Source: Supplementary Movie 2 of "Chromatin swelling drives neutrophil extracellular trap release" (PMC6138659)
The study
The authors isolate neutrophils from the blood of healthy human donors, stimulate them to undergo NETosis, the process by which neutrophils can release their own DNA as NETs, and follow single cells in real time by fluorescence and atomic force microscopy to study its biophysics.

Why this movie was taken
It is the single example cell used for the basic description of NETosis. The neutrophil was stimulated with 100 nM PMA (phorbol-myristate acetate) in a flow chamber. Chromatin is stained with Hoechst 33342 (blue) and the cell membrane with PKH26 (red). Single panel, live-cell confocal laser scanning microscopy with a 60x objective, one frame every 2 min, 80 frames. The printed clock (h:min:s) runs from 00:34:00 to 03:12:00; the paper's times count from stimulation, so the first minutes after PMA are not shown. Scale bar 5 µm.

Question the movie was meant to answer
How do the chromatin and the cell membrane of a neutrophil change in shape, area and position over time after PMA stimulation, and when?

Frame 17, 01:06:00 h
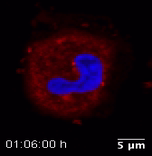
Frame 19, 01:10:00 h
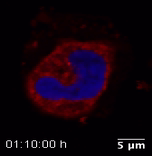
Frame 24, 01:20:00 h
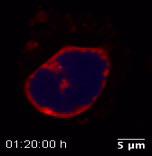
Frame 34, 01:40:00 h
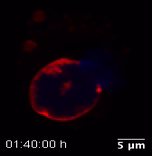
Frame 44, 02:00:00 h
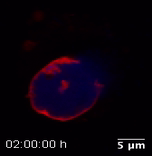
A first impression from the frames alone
The plasma membrane opens at the last visible anchored corner, not at the faintest stretch of rim. Seen: most corners round off after swelling, and one keeps a faint strand until about 94 min. The rim is continuous at 96 min, and by 100 min a gap of about 5 µm lies on that side. Just before opening, PKH26 was weakest along the lower side below the tear, while the corner that failed was bounded by a fairly thick rim. Local membrane or organelle thickness therefore did not predict the site. Known: swelling chromatin pressurizes the cell. Inference: a residual adhesion may weaken the cortex locally, or its release may shift load there, so adhesion could choose the exit of the NET. One cell cannot separate this from coincidence.

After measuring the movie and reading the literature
NET bursts out where the cell retracts last
This dying white blood cell tears open at the corner that held on longest, but the source paper already uses this same cell to show that such cells usually tear on the side that moved last, and the few neighbours we could measure do not show that the attachment itself picks the place.

The test that the adhesion idea needs, strand angle against exit angle in many cells or with altered adhesion, cannot be run on these movies. Only two cells show a usable strand, and one agrees.

A neutrophil dying by NETosis rounds up around its swelling chromatin and tears, letting the DNA out. The first reader noticed that this cell tore at the corner that had kept a faint strand, not where its rim was faintest. That is right. The strand sits at 42-46° from 82 to 94 min and is gone at 96 min; at 100 min the rim is missing from about 8 to 60°, with the DNA plume there. That stretch was brighter than the rest beforehand (122 against 94), and the faintest stretch stayed closed.

The frame between was overlooked. At 98 min the upper-right side has collapsed inward, the outlined area falls from 144 to 130 µm², and a new dim notch marks the upper edge of the coming tear while the rim is still closed in this plane. A bead in the field barely moves. The membrane signal does thin locally just before breaking, and an earlier opening outside the plane cannot be excluded.

In Supplementary Movie 1, late retraction and exit agree within about 45° in 4 of 6 cells, this cell included; one disagrees by 60-95° and one leaks at several places. Strand and exit agree in 1 of 2: the other cell's strand is some 53° from its exit. As a stand-in for adhesion, the sharpest lasting corner lies almost opposite the exit in two cells. Yet one of these also has a weaker corner about 15° from its exit, and the other's sharpest corner in its last frame is 44° from its exit. So adhesion is unsupported, not disproved. 

The source paper reports the place: rupture on the side of the last retraction, near the former long axis, in 17 cells. Its Fig. 6b is this same cell, strand visible but unmentioned; Fig. 1a shows it too. Fig. 6a and Supplementary Fig. 11 add nuclear position, and their cell 2, which looks like this one, has its slowest chromatin toward the same side. Strand, long axis, retraction and nucleus therefore all point one way, and this cell cannot separate them. Supplementary Fig. 12 and a later study show that PMA-stimulated NETosis hardly needs adhesion, which concerns whether, not where, the membrane breaks.

Seen: the order strand loss, collapse, notch, gap, in one cell. Untested: any cause. The finding is real but ordinary.

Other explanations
1. Residual adhesion chooses the exit (first reader). The needed test (strand angle against exit angle in many cells, or changed adhesion) cannot be run on these movies. Strand count: 1 of 2 agree (D's strand at 55-57° to about frame 36, exit at 3°). Corners, only a stand-in for adhesion: in C the sharpest corner is at 344° to the last frame and the exit at about 147°; in D the sharpest is at 165-169° to frame 38 and the exit at 3°. These speak against it; but C also keeps a weaker corner at 131-134°, about 15° from its exit, and D's sharpest corner in the last frame is at 47° with another at 23°, which soften the refusal. B's corner near 57-63° is far from its exit (287°). As a general rule about 10%.
2. Strand release, fast collapse, tear. For: strand lost 94-96, collapse 96-98, gap 98-100 min. Against: one cell, 2 min frames, no force measured. About 15% as a contributor here.
3. Already open above or below the plane by 98 min, so collapse follows failure. For: sudden area loss and new notch. Against: no Hoechst outside in this plane at 98 min; the paper sees retraction over the last 30 ± 16 min. About 30% for the last step.
4. Nucleus close to that side (Fig. 6a, Supplementary Fig. 11). Cell 2 there looks like this cell (inference from nuclear shape), with slowest chromatin in the 60° bin and rupture ring at upper right. It points the same way as strand and retraction, so it cannot be separated here; about 45% as a contributor.
5. Coincidence: a gap of 45-50° covers a given angle in about 13% of random cases (inference).
6. Focus or drift artefact: under 5%.

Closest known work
Nearest, opened: PMC6138659 (source). Same cell, frames and site; its predictors are last-moving side, long axis and nuclear position, not a tether; adhesion was tested only for the rate of NETosis. 
PMC6781793 (opened): PMA NETosis unaffected by substrate elasticity, integrin ligand or lack of adhesion; LPS NETosis needs adhesion. Passages read concern rates, not place.
PMC7132277: could not be opened, not used. PMC7502743, PMC10418979, PMC5423591: titles or abstracts only.
Left as new: only the strand and the order strand loss, collapse, notch, gap in one cell.

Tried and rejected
First polar scripts: one failed on a missing module, one used a drifting segmentation and is discarded. The automatic exit angle for the main cell in a check is contaminated by its shift at frame 33; the gap angles of a check are used. Curvature peaks in cell A before frame 18 are fragments from segmentation. The first bead check used the wrong place and was redone. Movies 13-15 have no membrane channel and Movie 8 is a rotating 3D view at 10 min steps, so neither tests the tether. My first version said two neighbours contradict the adhesion idea; that rested on corners, not strands, and left out secondary corners near the exits, so it is narrowed here.

